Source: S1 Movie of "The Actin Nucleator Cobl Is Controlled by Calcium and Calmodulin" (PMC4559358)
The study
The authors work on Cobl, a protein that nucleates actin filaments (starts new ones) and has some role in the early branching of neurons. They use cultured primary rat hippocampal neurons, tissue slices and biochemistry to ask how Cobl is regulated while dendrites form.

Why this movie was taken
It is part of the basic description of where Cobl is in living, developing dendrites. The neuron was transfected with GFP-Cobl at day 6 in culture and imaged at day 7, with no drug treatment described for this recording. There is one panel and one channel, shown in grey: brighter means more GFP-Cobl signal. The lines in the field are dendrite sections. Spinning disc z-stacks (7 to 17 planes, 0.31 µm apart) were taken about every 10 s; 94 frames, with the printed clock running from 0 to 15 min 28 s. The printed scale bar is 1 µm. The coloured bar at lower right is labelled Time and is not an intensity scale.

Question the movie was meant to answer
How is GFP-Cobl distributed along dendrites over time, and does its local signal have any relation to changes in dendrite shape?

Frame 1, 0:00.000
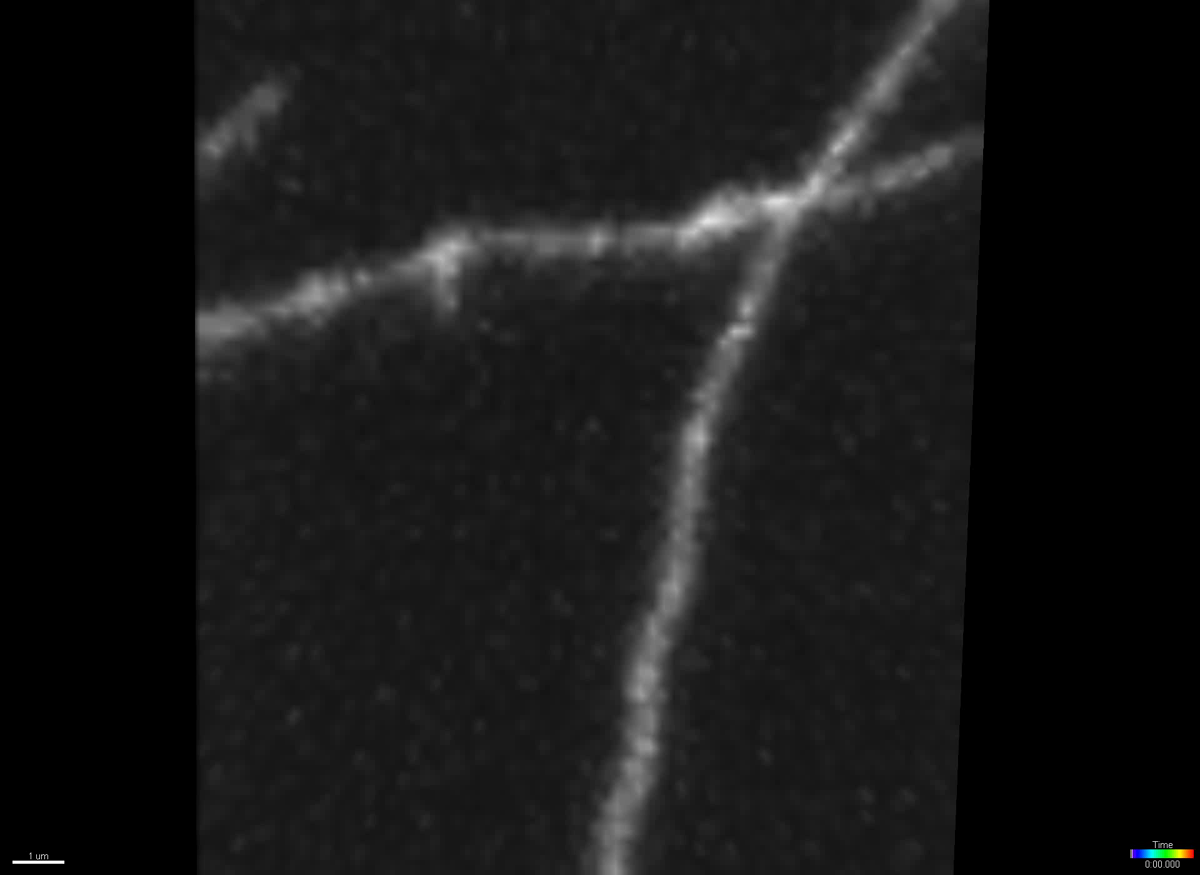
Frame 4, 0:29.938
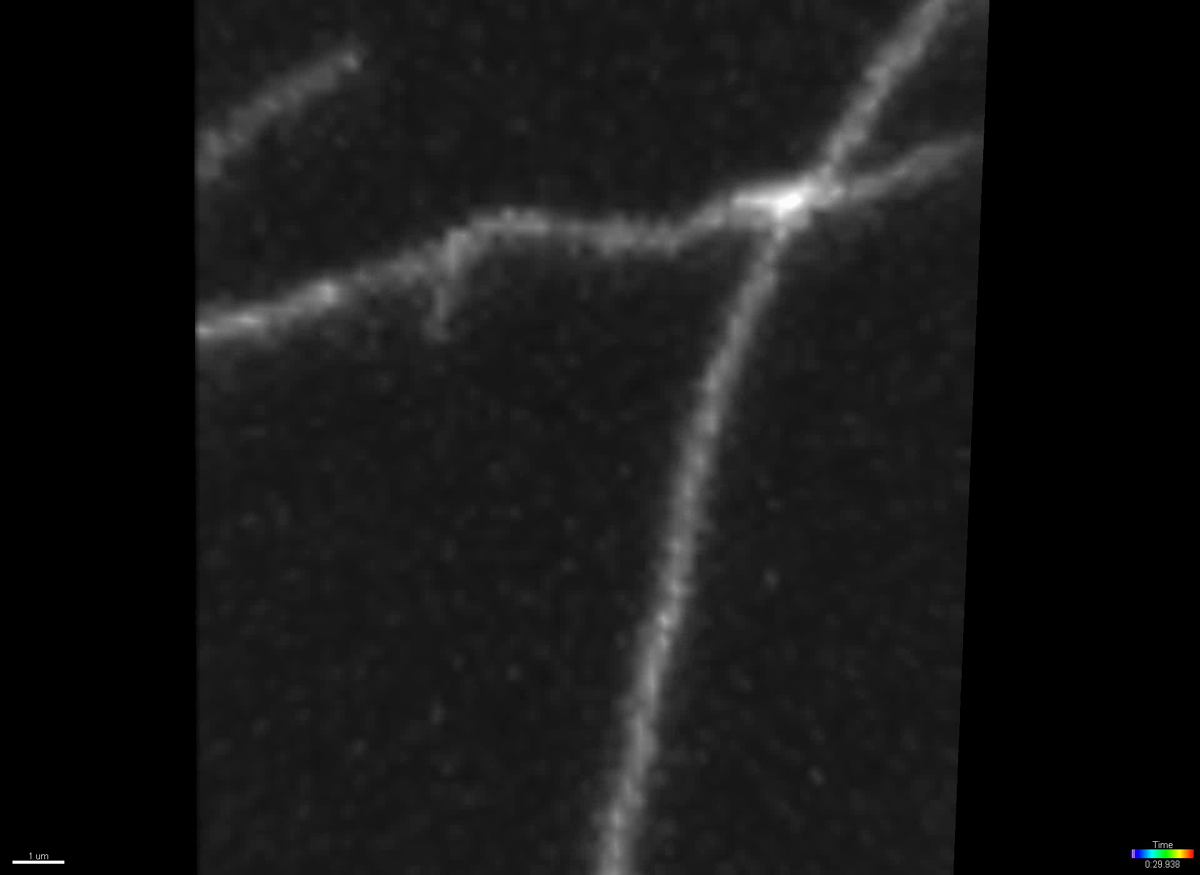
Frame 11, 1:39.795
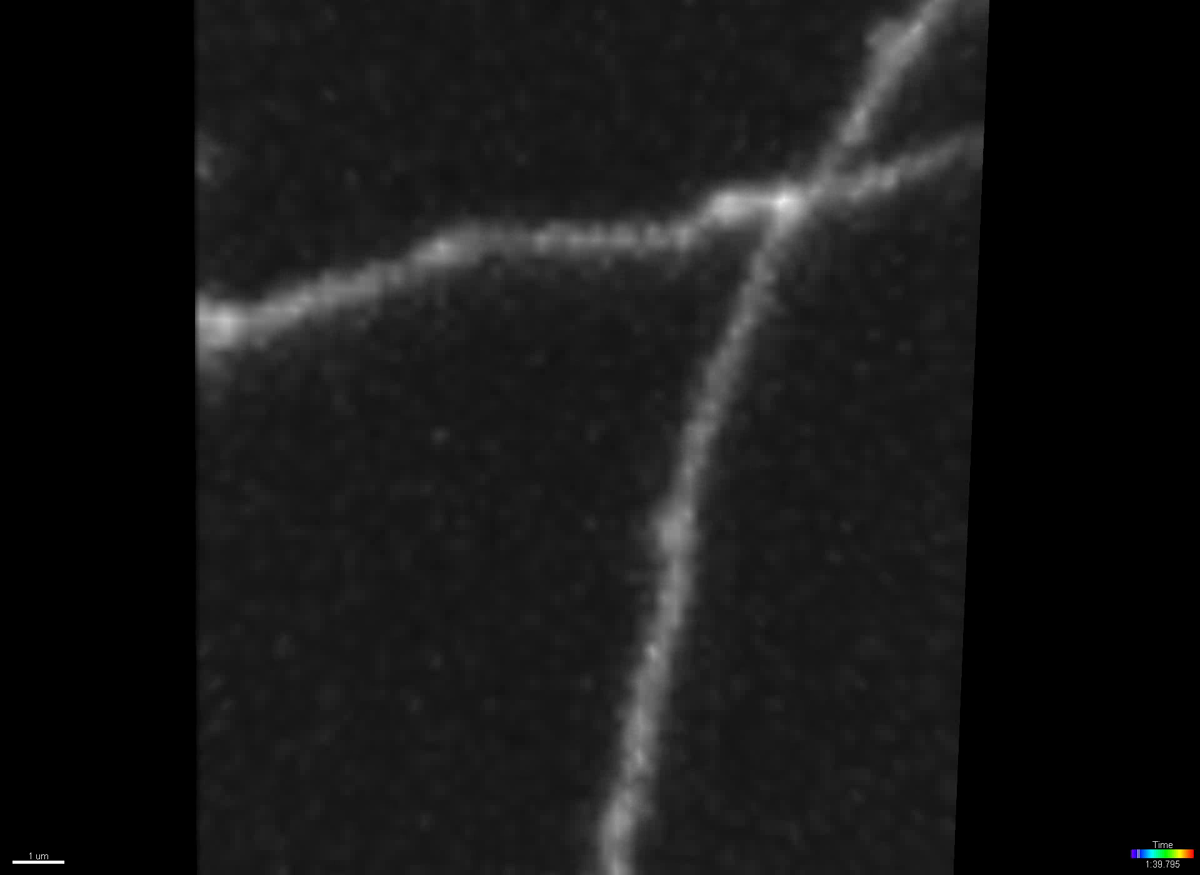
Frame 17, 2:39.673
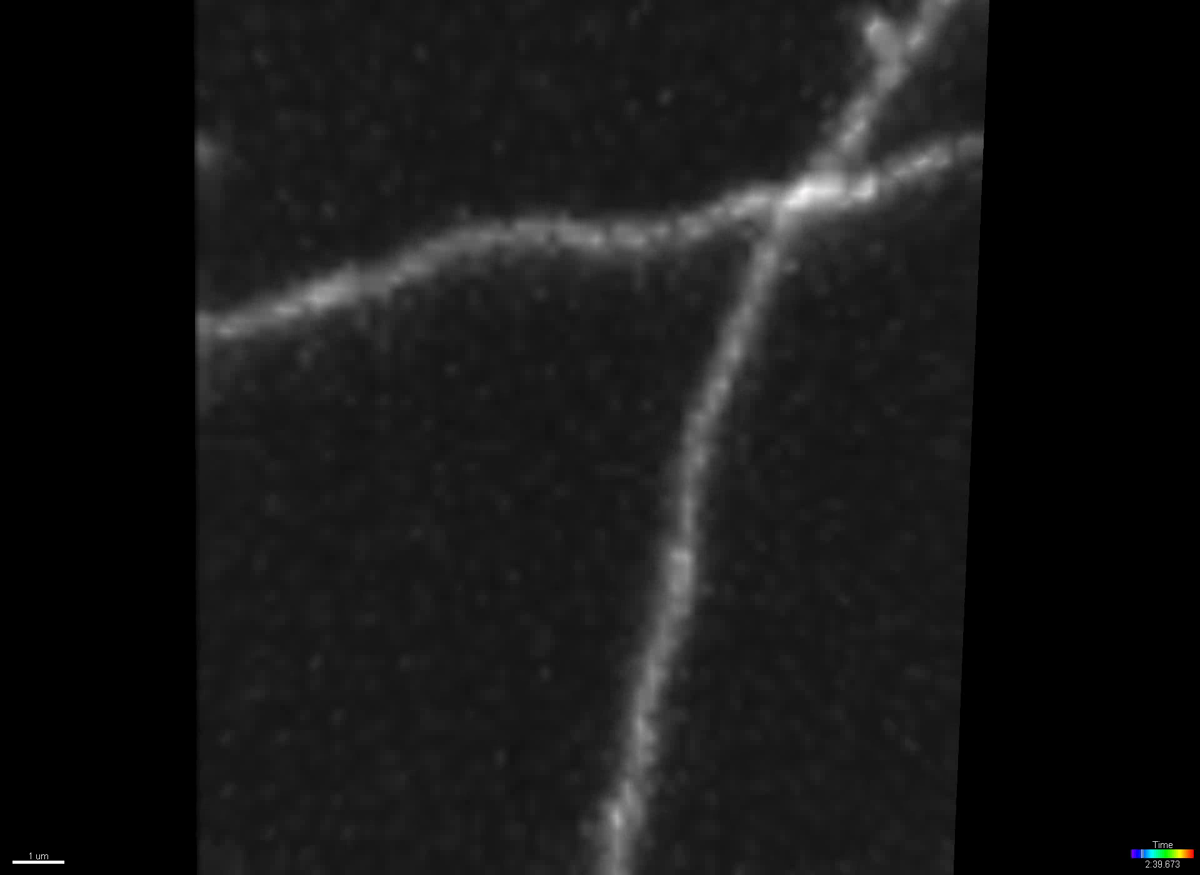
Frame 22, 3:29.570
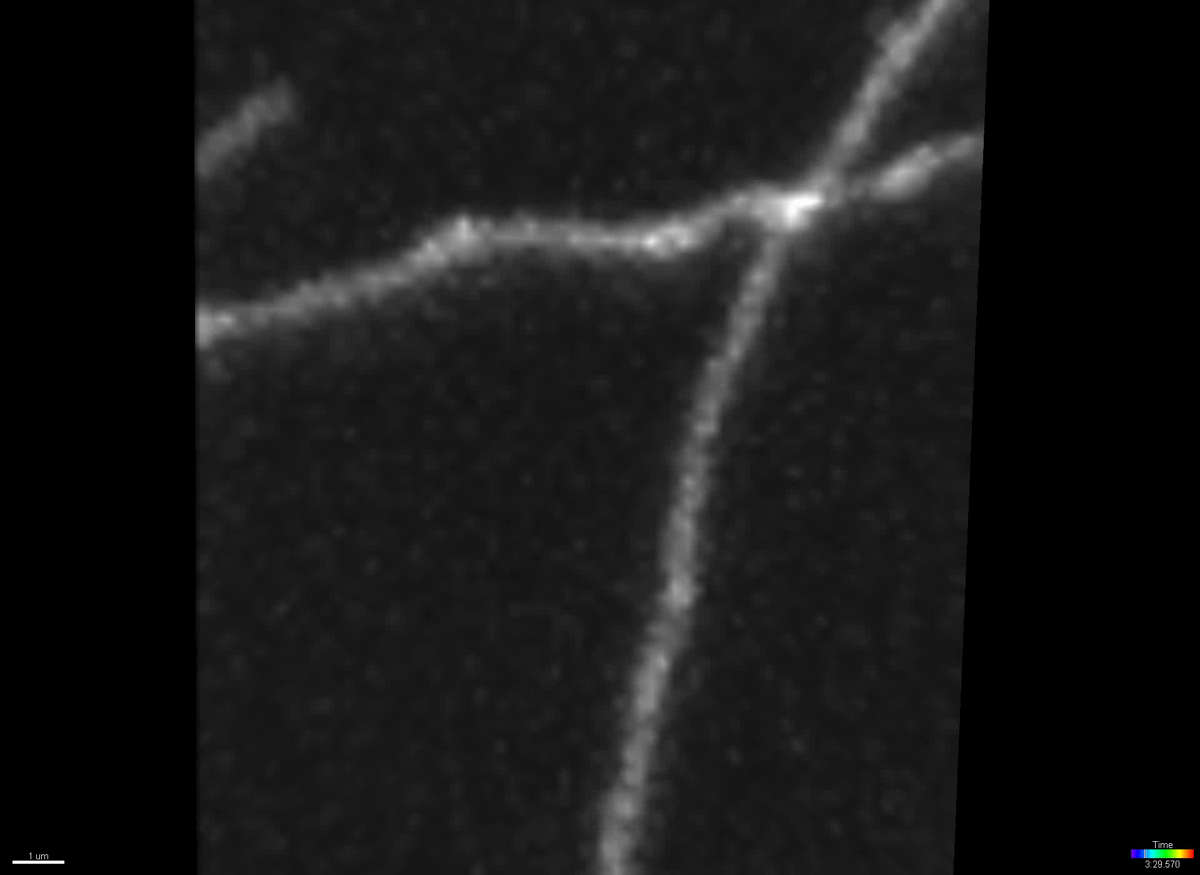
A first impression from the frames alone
Bend and field-edge sites take turns, so the dendrite mostly carries one large outgrowth at a time. The frames show a sequence of hand-offs. The first bend protrusion is gone by about frame 9, and the edge swells by frame 11. The edge protrusion occupies frames 27-44 while GFP-Cobl sits at the bend without outgrowth. The edge protrusion has collapsed to a knob at frame 44, and the bend launches at frames 45-46. The bend protrusion is absorbed by frame 56, and the edge swells at frames 57-61. That bulge subsides before the bend launches again at frames 72-73, although a weaker edge swelling returns at about that time. The earlier notes described neighbouring processes as independent. Inference: the two sites may compete for a shared local pool of actin monomer, Cobl, membrane or cytoplasm, or one protrusion may inhibit the other. This could explain why a bright bend patch waited about four minutes. With only about four hand-offs in one neuron, chance remains possible.

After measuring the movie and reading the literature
Neighbouring dendrite outgrowths: turn-taking not shown
Two spots about 5 µm apart on one growing dendrite never carried long protrusions at the same moment, but only one true switch was seen, chance gives the same non-overlap about a third of the time, and one pair of sites in another movie carried long protrusions together.

First, what cannot be settled: this movie has too few episodes to prove or exclude coupling between the two sites, and the experiments that would decide it (many dendrites, removal of one protrusion) cannot be run here.

The movie follows GFP-Cobl in a young hippocampal dendrite. The first reader saw the bend and the field edge, about 4.8 µm apart, protrude in turn. The order of events is right: bend at frames 1-6, edge at 28-45, bend at 46-54, edge swelling at 58-62, bend from 72. But only 1 of 4 hand-offs joins two long protrusions, at frames 45-46, and there the shrinking edge stub and new bend protrusion coexist for several frames. The other three have only a swelling on the edge side. A further process from the left edge reached 4.1 µm while the first bend protrusion was out. Both left-edge processes have off-field bases.

No frame has both sites above 2 µm, yet 31-42% of shuffles also give none. Length correlation is r = -0.19 over frames 1-76, unremarkable against shifts, and raw Cobl at the two sites is not anti-correlated. Three results go the other way: the frame 45-46 switch is tighter than 96-98% of shifts, edge shaft signal falls when the bend protrusion is long (r = -0.29, and -0.49 over the whole movie), and one S4 pair is anti-correlated (r = -0.36). The first is a single event chosen after the fact, the second is measured at the cropped border, and the third is matched by a positive S4 pair (r = +0.58).

Of three other movies, only S4 offered a test. One pair of sites 5.0 µm apart carried protrusions longer than 2.5 µm together in 27 of 110 pre-drug frames, and longer than 3 µm in 14. That shows coexistence is possible, against a strict one-at-a-time rule. It does not show independence, because one site was nearly always occupied. S2 and S3 each show one major outgrowth.

The plainest account, inferred, is intermittent protrusion at sites that need not interact. Competition or inhibition remains possible but has no consistent support; the bend stayed Cobl-rich during the edge outgrowth, which argues against loss of Cobl itself.

Fig 1C and S1 Fig are this recording and mark the bend's three attempts; the edge process is unmarked and I found no passage on site interaction. The nearest opened paper models competition for tubulin between whole branches (PMC3911915). A micron-scale version would be new but is not shown here.

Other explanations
(a) Competition for actin, Cobl, membrane or cytoplasm, or lateral inhibition: about 13%. The tests it needs (many uncropped dendrites with shuffled site pairs; removing one protrusion) cannot be run here. For: no frame with both >2 µm in S1; tight switch at 45-46 (1 event); edge shaft signal vs bend length negative; S4 upper site vs left-side process at lower site r = -0.36 (no shift as negative). Against: S4 upper site vs right-side process r = +0.58; vs longest lower-site protrusion r = -0.20 (0.16 of shifts); coexistence in S4; the bend patch stayed Cobl-rich during the edge outgrowth, so Cobl was not drained from it.
(b) Shared slow driver (Ca2+, whole-dendrite movement): about 8%. No Ca2+ channel in S1; untested. The positive raw Cobl correlation over frames 1-94 (r = +0.31) would fit it weakly.
(c) Artefact of crop, focus or splicing: about 4%. Protrusions are real and frames unique, but both left-edge processes have off-field bases, so their origin and full length are unknown.
The four-minute wait of the bright bend patch (frames 22-45) stays unexplained.

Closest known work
Nearest opened: PMC3911915 (passages): one branch's outgrowth with retraction of neighbours, modelled as tubulin competition. Same idea; differs in scale (whole branches, hours) and resource (no actin). Left as new would be a micron-scale, minutes-scale version, which is not demonstrated here. 
PMC4559358 (opened): same recording; reports bend retries, not alternation. 
PMC8282341 (passages): Cobl-like and syndapin I at sites with repeated attempts; no site competition in passages read. 
PMC4559444 (passages): commentary on the source; none in passages read. 
Abstract only: PMC3240471 (resource competition between neurite branches), PMC3788765 (dendritic filopodia contacts).

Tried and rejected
First length segmentation mixed shaft fringe into lengths; discarded, with its negative area correlation (r = -0.20, 0.04 of shifts) and its edge-vs-upper correlation (r = -0.42). Its ratio-based positive Cobl correlation (r = 0.45) discarded because the ratios share a denominator. Redone at three settings, same conclusion. Frame 66 bend detection treated as noise; late bend lengths filled to at least 6 µm where segmentation breaks at the crossing. S4 lengths agree with gridded frames; control box median 0.8 µm, 90th percentile 1.28 µm, so only >=2 µm used. Earlier use of the S4 '74 vs 74.6 expected' figure as evidence of independence is withdrawn: one site was almost always occupied.

